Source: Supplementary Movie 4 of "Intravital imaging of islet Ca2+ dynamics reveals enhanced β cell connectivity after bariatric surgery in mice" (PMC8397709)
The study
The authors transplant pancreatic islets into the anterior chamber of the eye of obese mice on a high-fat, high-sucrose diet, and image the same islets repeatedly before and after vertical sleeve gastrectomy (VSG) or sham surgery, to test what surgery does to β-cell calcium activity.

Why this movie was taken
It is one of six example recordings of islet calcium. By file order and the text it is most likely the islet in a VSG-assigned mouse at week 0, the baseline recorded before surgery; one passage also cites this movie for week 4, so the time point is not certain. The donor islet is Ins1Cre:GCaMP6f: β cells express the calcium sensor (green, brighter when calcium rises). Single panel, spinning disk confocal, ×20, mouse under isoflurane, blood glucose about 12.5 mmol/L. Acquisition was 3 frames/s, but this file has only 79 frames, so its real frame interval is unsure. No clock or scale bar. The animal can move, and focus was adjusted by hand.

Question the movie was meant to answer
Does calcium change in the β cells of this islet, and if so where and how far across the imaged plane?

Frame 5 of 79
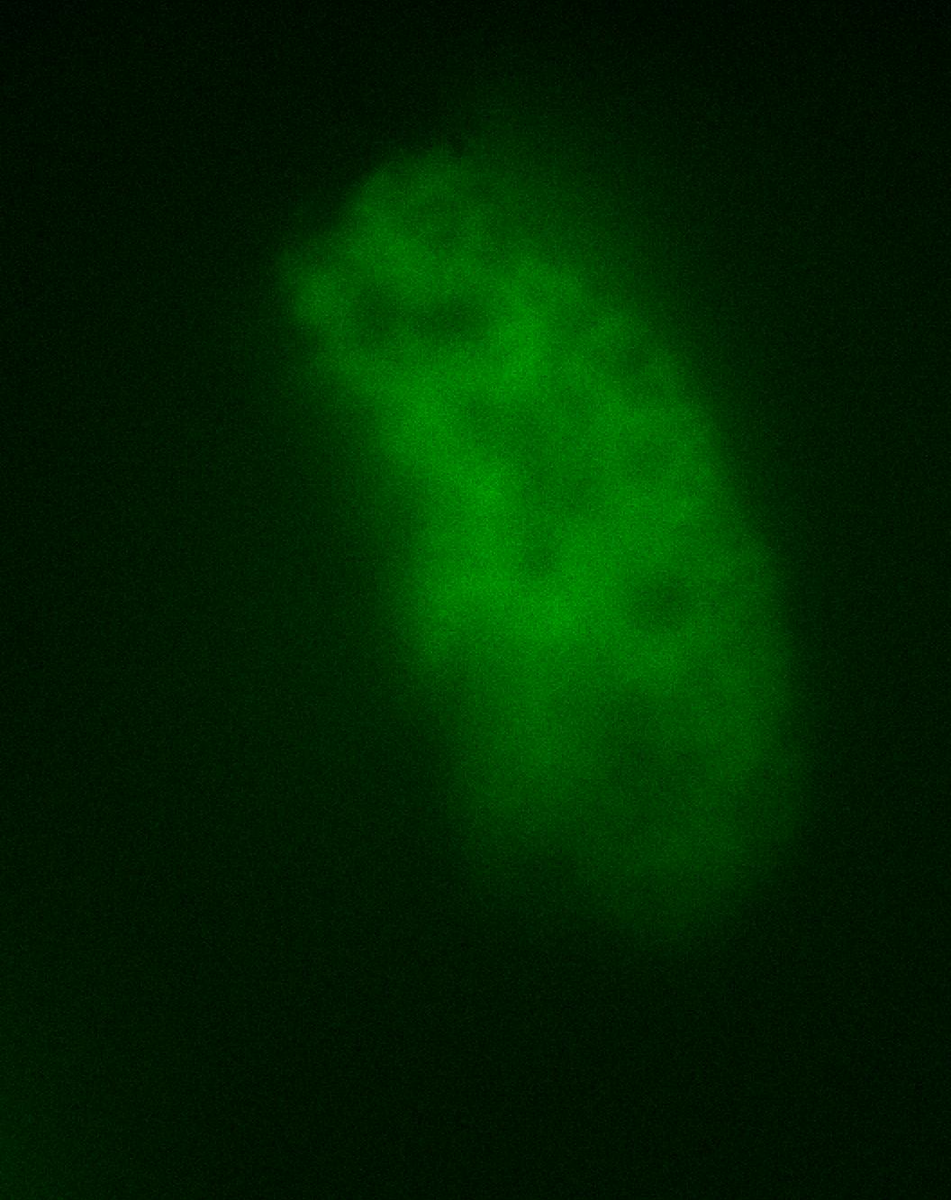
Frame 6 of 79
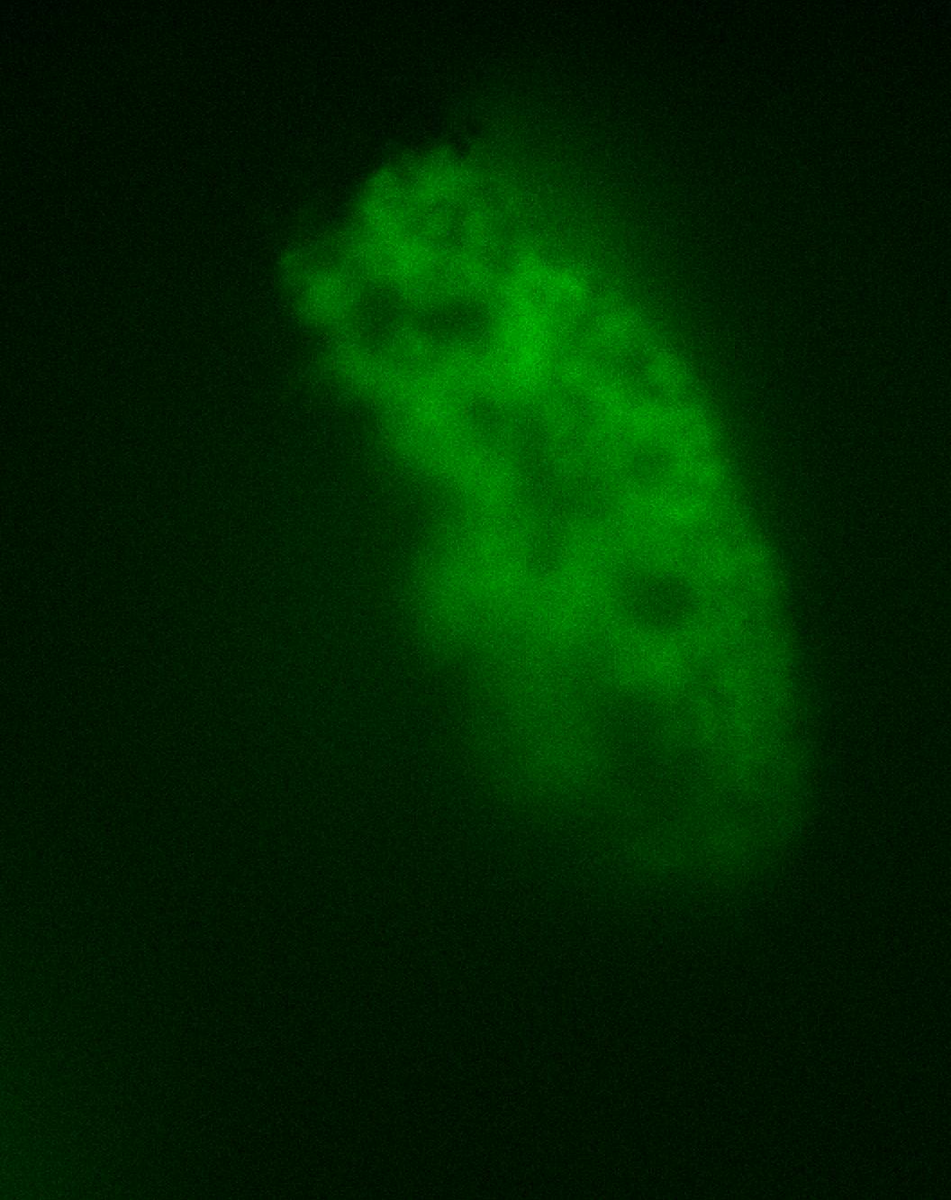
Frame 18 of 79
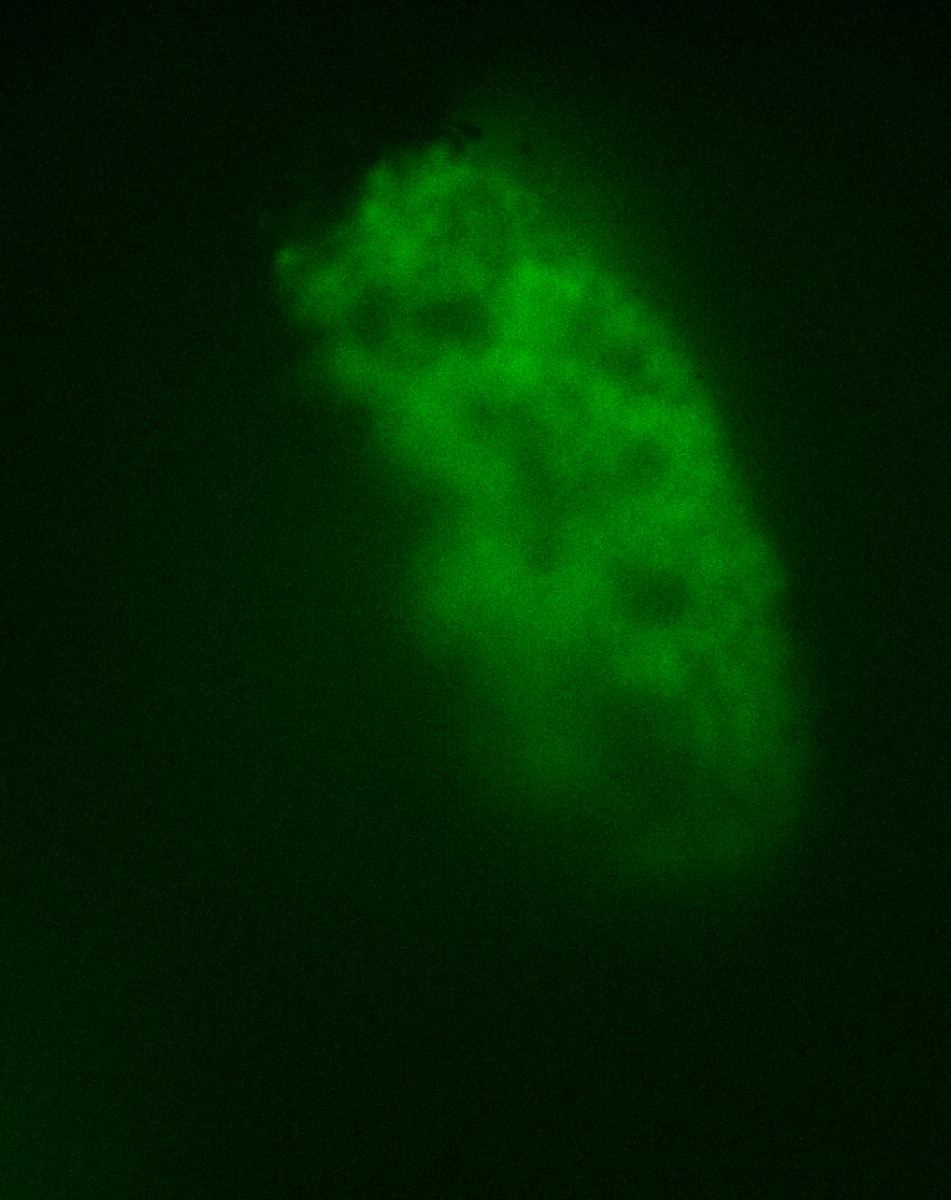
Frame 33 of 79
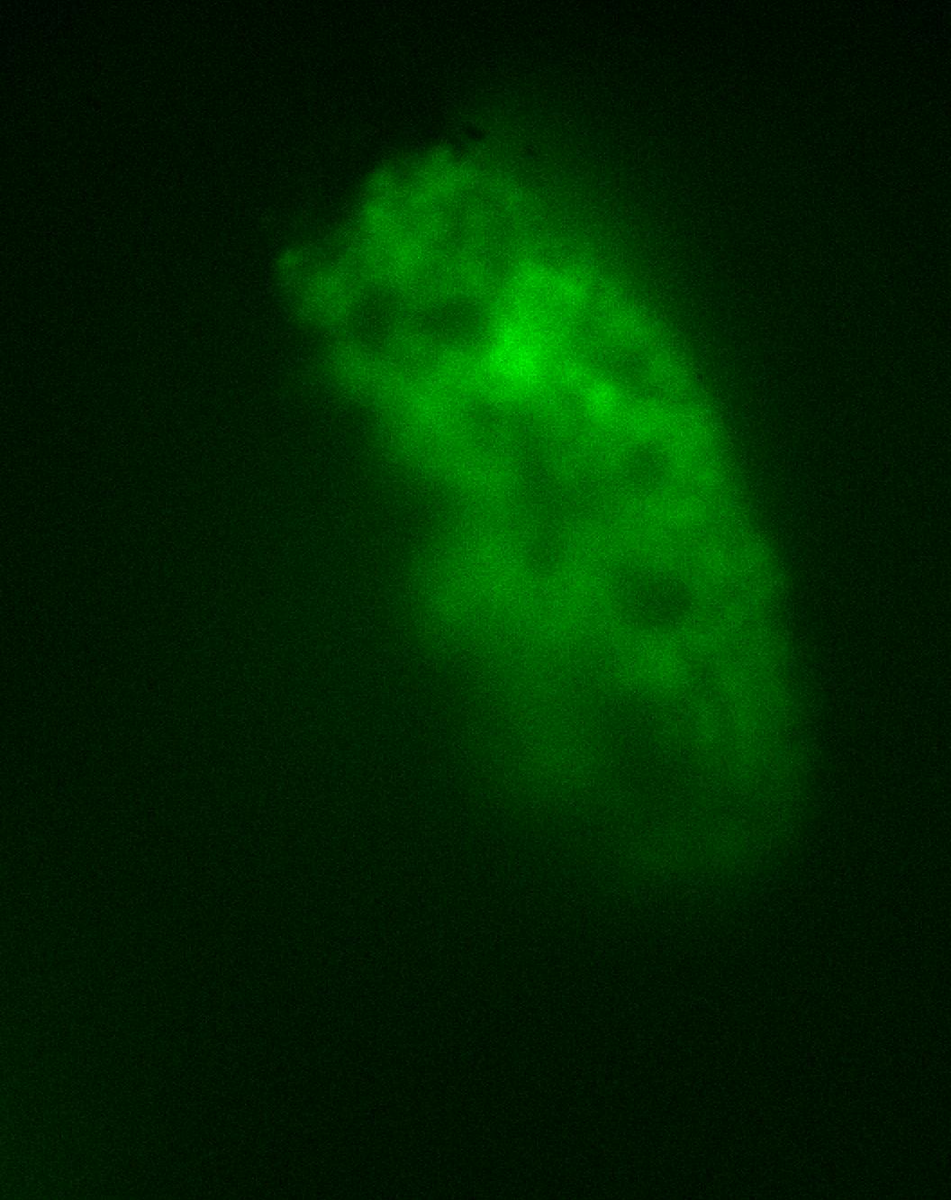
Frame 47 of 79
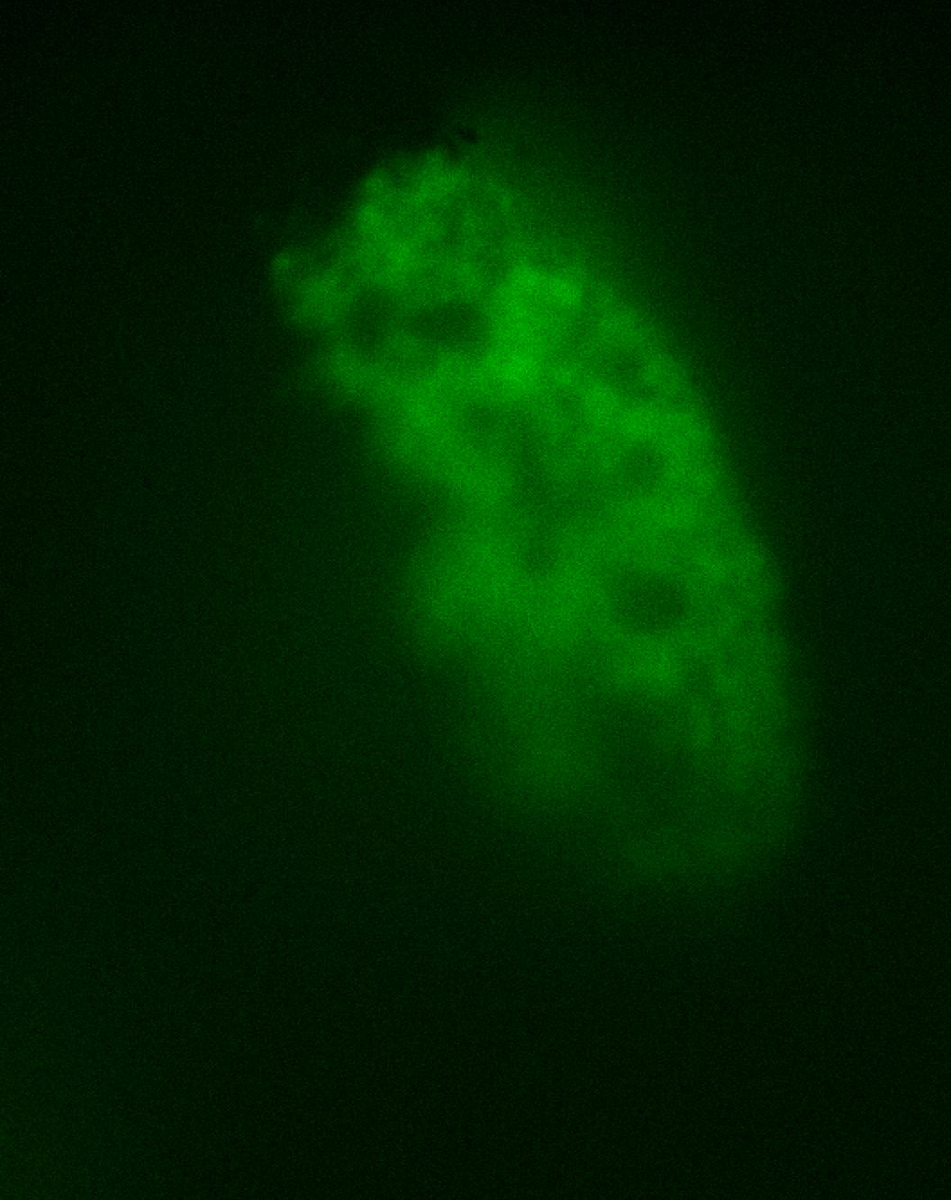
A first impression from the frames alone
Breath frames sample another depth and hint that the first 'local' event was larger out of plane. Seen: in the breath-displaced frames 27 and 32, during the first event, the kymograph stripe below the cluster is brighter than in most earlier breath frames (5, 10, 16, 21). At frame 27 the flank next to the cluster also looks brighter than at frame 21. In the in-focus frames between them the flank stays at rest. Inference: each breath moves the plane to another cell layer, so active β cells at that depth could be visible only then. The in-plane event, at most about a fifth of the islet area, might be the edge of a larger active volume, which could also explain why two separated foci switched on together. A deeper-than-usual excursion at frame 27 is the main alternative.

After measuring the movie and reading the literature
Breathing blur inflates a local calcium flash
In one recorded islet, breathing blends a shifted, blurred view into occasional frames and spreads a local calcium flash onto nearby tissue; of two such frames during the flash, one is a little brighter than this blur predicts and one is dimmer, so a larger hidden active region is neither shown nor excluded.

Was the first, seemingly local calcium event the edge of a larger active volume, glimpsed only when breathing moved the plane? No volumetric record exists, so depth cannot be tested directly. What can be tested is whether breath frames carry more light than breathing itself would put there.

Every few frames one blurs, presumably a breath. Two fall within the event, 27 and 32. In both, the flank is brighter (133 and 123) than in all seven quiet breath frames (110-116), and their blur lies inside the quiet range. That part stands. But the flank is not at rest in the sharp frames: it rises from about 100 to 109-113. Only frame 27 clearly exceeds the sharp frames; frame 32 matches them.

The first reader's rivals omit smear of the event itself. The breath frames fit as unmoved image plus a blurred copy displaced down and left, as expected if an exposure spans part of a breath. The cause is inferred; a 300 ms exposure is stated only for a related protocol. I fitted this mixture outside the event and applied it to the sharp event images, against four deep quiet baselines.

At frame 27 the flank shows 19.9 counts: 9.9 are present in focus, smear adds 4.8, and 5.2 (3.4-6.7) remain. That remainder exceeds the error among deep quiet frames (up to 3.1) and in all four event-2 breath frames (-1.2 to +3.2). This counts against smear as the whole answer. At frame 32 the flank shows 9.8 where 14.1 is predicted, and the lit area is smaller than in its sharp neighbours. This counts against a hidden larger event. So one of two frames favours each side. The frame 27 excess also includes the core, so it does not point to new flank cells. A hidden 12-count source would add only 2-6 counts, so frame 32 excludes only a strong one.

In Movie 2, one of two active breath frames (19) exceeds its prediction; quiet Movie 3 shows none in seven. Depth and a brief rise cannot be separated there.

The paper does not discuss this in what I read. Its trace seems to cover only the second event, and the peer-review reply concedes that waves are defined in an optical section. Whole-islet imaging already shows that single planes can skew wave analysis, and axial motion is a known confound.

Verdict: a real brightening; halo and smear account for about three quarters of it at frame 27 and all at frame 32. A larger out-of-plane event is undecided and rests on one frame.

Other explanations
1) Larger active volume out of plane (about 23%). For: frame 27 residual 3.4-6.7 counts on 4 of 4 deep baselines; summed dF 1.62 vs 1.32 in focus. Against: 1 of 2 event breath frames goes the other way: frame 32 is below prediction, its summed dF is 1.04 vs 1.41 and its lit area shrinks. The residual at 27 includes the core, so it is not specific to new cells. It could be rescued only by assuming the deeper cells had gone quiet by frame 32, which is untested.
2) Deeper excursion at frame 27 (about 5%). Against: blur and fitted weights (0.59, 0.51) match quiet frames 10 (0.58, 0.50) and 44 (0.59, 0.50).
3) One-frame calcium rise in the imaged tissue at frame 27 (about 7%). For: core and flank are both above prediction. Against: flank is 111 in both 26 and 28.
None of these can be separated from a fault of the empirical operator, which treats the displaced view as the same cells blurred.

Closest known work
Nearest opened: PMC11820133, light-sheet imaging of whole mouse islets ex vivo; single planes can skew network and wave consistency analyses. Same: one plane samples only part of the islet. Differs: direct 3D, no breathing, no in vivo partial waves. PMC7318612 (opened): axial motion in mouse cortex can mimic activity; correction altered apparent locomotion dependence in 27% of 1321 synapses. Same: z-motion confounds single-plane calcium signals. Differs: tissue, multiphoton imaging, a reference volume available. PMC11996457 (tried, no usable text): islet networks in the eye chamber over time. PMC3543396 (search abstract only): filtering respiratory motion in intravital imaging. Left as new: only that breath frames in this movie carry a mixed view; no new biology is shown.

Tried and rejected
Gaussian defocus without displacement: flank 11.6-11.7 predicted vs 20.0, rejected as sole cause. Free blur and shift: amplitude 1.13 at 27, 0.69 at 32, inconsistent. Summed fluorescence as a test for new emitters: up at 27, down at 32, indecisive. Shallow quiet frames 16, 39, 49 as baselines raise the frame 27 flank excess to 10-12 counts, and frame 32 to +1 to +3, because their smear is smaller; only deep frames were used. Operators applied to event dF without matched baselines gave 14.9-16.8 at frame 27, a smaller shortfall. My first claim that smear explains most of the breath-only extra was dropped: it explains about half at frame 27. First blend run returned nothing, repeated in a check.

